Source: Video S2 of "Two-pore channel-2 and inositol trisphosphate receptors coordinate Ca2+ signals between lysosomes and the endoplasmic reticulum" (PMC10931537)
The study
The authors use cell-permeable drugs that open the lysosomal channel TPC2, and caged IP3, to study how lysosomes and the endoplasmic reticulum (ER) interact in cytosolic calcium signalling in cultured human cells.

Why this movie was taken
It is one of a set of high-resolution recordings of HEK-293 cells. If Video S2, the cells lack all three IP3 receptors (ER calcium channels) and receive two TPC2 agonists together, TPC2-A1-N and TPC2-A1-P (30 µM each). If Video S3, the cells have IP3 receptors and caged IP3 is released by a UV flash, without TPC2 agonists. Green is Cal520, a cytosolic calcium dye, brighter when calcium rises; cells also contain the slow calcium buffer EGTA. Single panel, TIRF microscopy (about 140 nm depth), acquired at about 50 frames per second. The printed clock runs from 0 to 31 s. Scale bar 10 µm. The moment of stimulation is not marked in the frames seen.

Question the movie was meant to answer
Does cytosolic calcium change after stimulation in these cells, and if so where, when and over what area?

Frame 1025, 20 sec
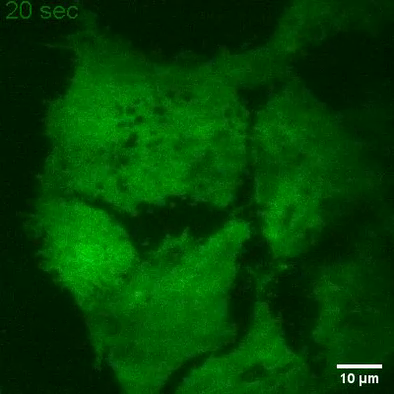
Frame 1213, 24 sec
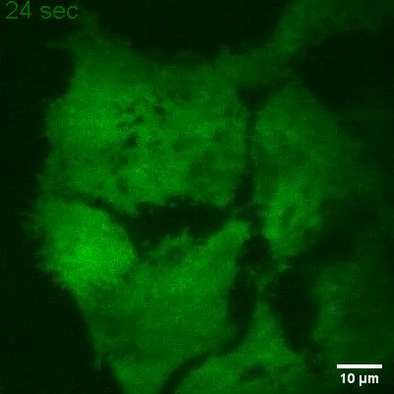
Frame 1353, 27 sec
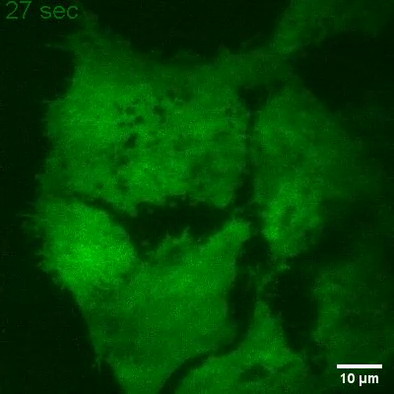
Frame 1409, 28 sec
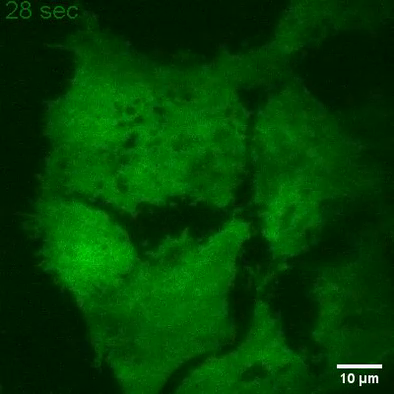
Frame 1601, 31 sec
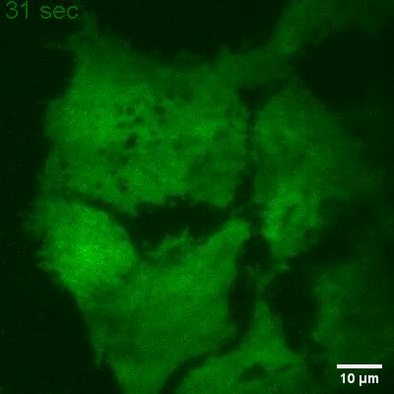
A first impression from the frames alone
One calcium source switches on and off for over eight seconds without spreading. Seen: a Cal520 patch about 3.3 µm wide stays 15-20% above baseline from about 20.3 to 28.8 s. Several full drops to baseline last from under a tenth to a few tenths of a second, and the final shut-off is abrupt. The patch is visible as a faint raised area in the close-ups at frames 1281-1409. Known: ordinary IP3 puffs in HEK cells last about 30 ms and terminate themselves. Inference: the abrupt all-or-none steps resemble one channel, or a few, with long open times, held at a local steady state by diffusion, EGTA and pumps. The channel could be lysosomal TPC2, a modified ER channel, or a plasma-membrane channel directly beneath the patch. If the cells lack IP3 receptors, the movie may show near-unitary calcium flux through another channel in an intact cell.

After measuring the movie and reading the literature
A calcium hot spot flickers for eight seconds
In one drug-treated human cell reported to lack all IP3 receptors, a single fixed spot about 3.6 µm wide stayed high in calcium for about 8.5 seconds, dropping to near baseline and returning several times, whereas the paper's pooled kinetics describe events of about a tenth of a second.

Untested first: nothing here can identify the channel, because there is no zero-calcium, TPC2-knockout, vehicle or lysosome-marker recording, and only one movie of cells without IP3 receptors.

The movie is Video S2: its field is printed in Fig. 3C as triple-knockout cells given both TPC2 agonists. From about frame 1010 to 1448, one spot in the large upper cell stays bright. On its plateaus it is 16-23% above baseline, against noise of 1.5%, is about 3.6 µm wide and keeps its place. Five closures of 0.12-0.35 s return to near baseline, and the last shut-off takes one or two 60 ms samples. Brightness and sharpness elsewhere do not change with it, and none of 300 random patches comes close. The observation is real, in 1 of 1 such movie.

The reading of one channel flipping between two levels is not supported. The spot comes on over about 1.6 s, has preferred open levels near 12% and 22%, and once reopens at 41%. Four of five plateau segments vary more than noise predicts. I infer a few channels, or one with sublevels.

Does it repeat? With matched sampling, unbroken runs of a second or more occur in 3 of 5 other movies: 4 of 4 movies containing A1-N, counting this one, and 0 of 2 without it. That fits a link to A1-N, but some of those runs are ramps or faint, and it is one movie per condition. Against it, a few local events precede the expected addition of drug, including weak flickers in this movie. How exceptional this site is also depends on the detector: its occupancy is 79% by one measure and 47% by a stricter one, close to sites in S1 and S4.

TPC2 is the favoured candidate at about 40%. A membrane channel is possible, since the listed buffer contains calcium and Piezo1 flickers without added stimulus in other cells. So is a TPC-independent effect of A1-N, reported later.

The authors do not mark this spot. Their kinetics figure describes rises and falls within about 100 ms and the text says knockout left kinetics unchanged. The nearest paper, the first tuff report, describes puff-like events; HEK puffs last about 30 ms. On-off calcium signals from single channels are known. What is left is one unreported, unusually long, multi-level burst of unknown source.

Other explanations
1. Plasma-membrane channel under the patch (Piezo1 flicker, TRP or Orai sparklet). For: HBS2 is listed with 1.26 mM calcium; Piezo1 flickers occur without added stimulus in cells imaged with Cal-520 TIRF; TRPV1 sparklets show two amplitudes in HEK cells; some pre-agonist activity. Against: no runs of 1 s or more in the IP3 or P+IP3 movies, n=2. Not excluded; about 0.27.
2. ER release through another channel, or TPC-independent action of TPC2-A1-N. For: A1-N raises calcium in TPC1/2 double-knockout MEF, J774 and HeLa cells, largely thapsigargin-sensitive and reported IP3-receptor-independent. Against: those are global signals without local TIRF events in what I read; PMC9346130 reports loss of response in TPC2-knockout SK-MEL-5 cells. About 0.2.
3. One channel with one conductance (first reader's strongest form). Against: ramp, levels, excess variance. Substates or slow dye/store changes could mimic this. About 0.1 as the gating description, whichever channel it is.
4. Focus, vesicle or ruffle artefact. Against: repeated abrupt reversals at a fixed centre, unchanged far-field brightness and sharpness. About 0.03.
5. Residual IP3 receptor activity. HEK puffs last about 30 ms, about 60 ms for IP3R2; genotype untestable here. About 0.03.

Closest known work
Nearest: PMC9346130 (opened), the first tuffs, in wild-type HEK with the same dye and TIRF; puff-like with comparable rise and fall times across agonists. Its kinetics figure and movies were not viewed. What is left as new: one 8.5 s multi-level burst, in a 3KO cell.
PMC10931537 (source, opened): tuffs in 3KO cells; same movie, this site unmarked.
PMC4337616 (opened): single TRPV1 sparklets in HEK cells with on/off steps and two amplitudes; same kind of signal, expressed membrane channel.
PMC6685976 (opened): endogenous Piezo1 flickers by Cal-520 TIRF; other cells, durations not extracted.
PMC6127726 (opened): HEK puffs, about 30 ms, with stepwise closures.
PMC8140081 (opened): NAADP elementary events in beta cells, seen with external EGTA.
PMC12446622 (opened): TPC-independent A1-N action.
PMC13192893 (abstract only): optical single-channel recording of Orai1.

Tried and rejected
Single two-level channel: not supported. Focus, drift, brightness, duplicated frames: rejected. Source depth from the radial profile: fits of 1.2-1.9 µm for all four sites are uncorrected for blur and dye spread, so they cannot separate membrane from lysosome. My earlier comparison of burst counts across movies mixed sampling rates and counted this patch's own runs three times; replaced by matched sampling, which adds S6 to the movies with long runs. Claim that this is the most persistently active flickering site: depends on the detector, dropped. S1 (311,307) and (275,250) both end at frame 202 and look like a common baseline change; S1 (203,146) and S4 (184,219) are smooth ramps; S6 ends in a global signal. None of these is counted as a flickering burst.

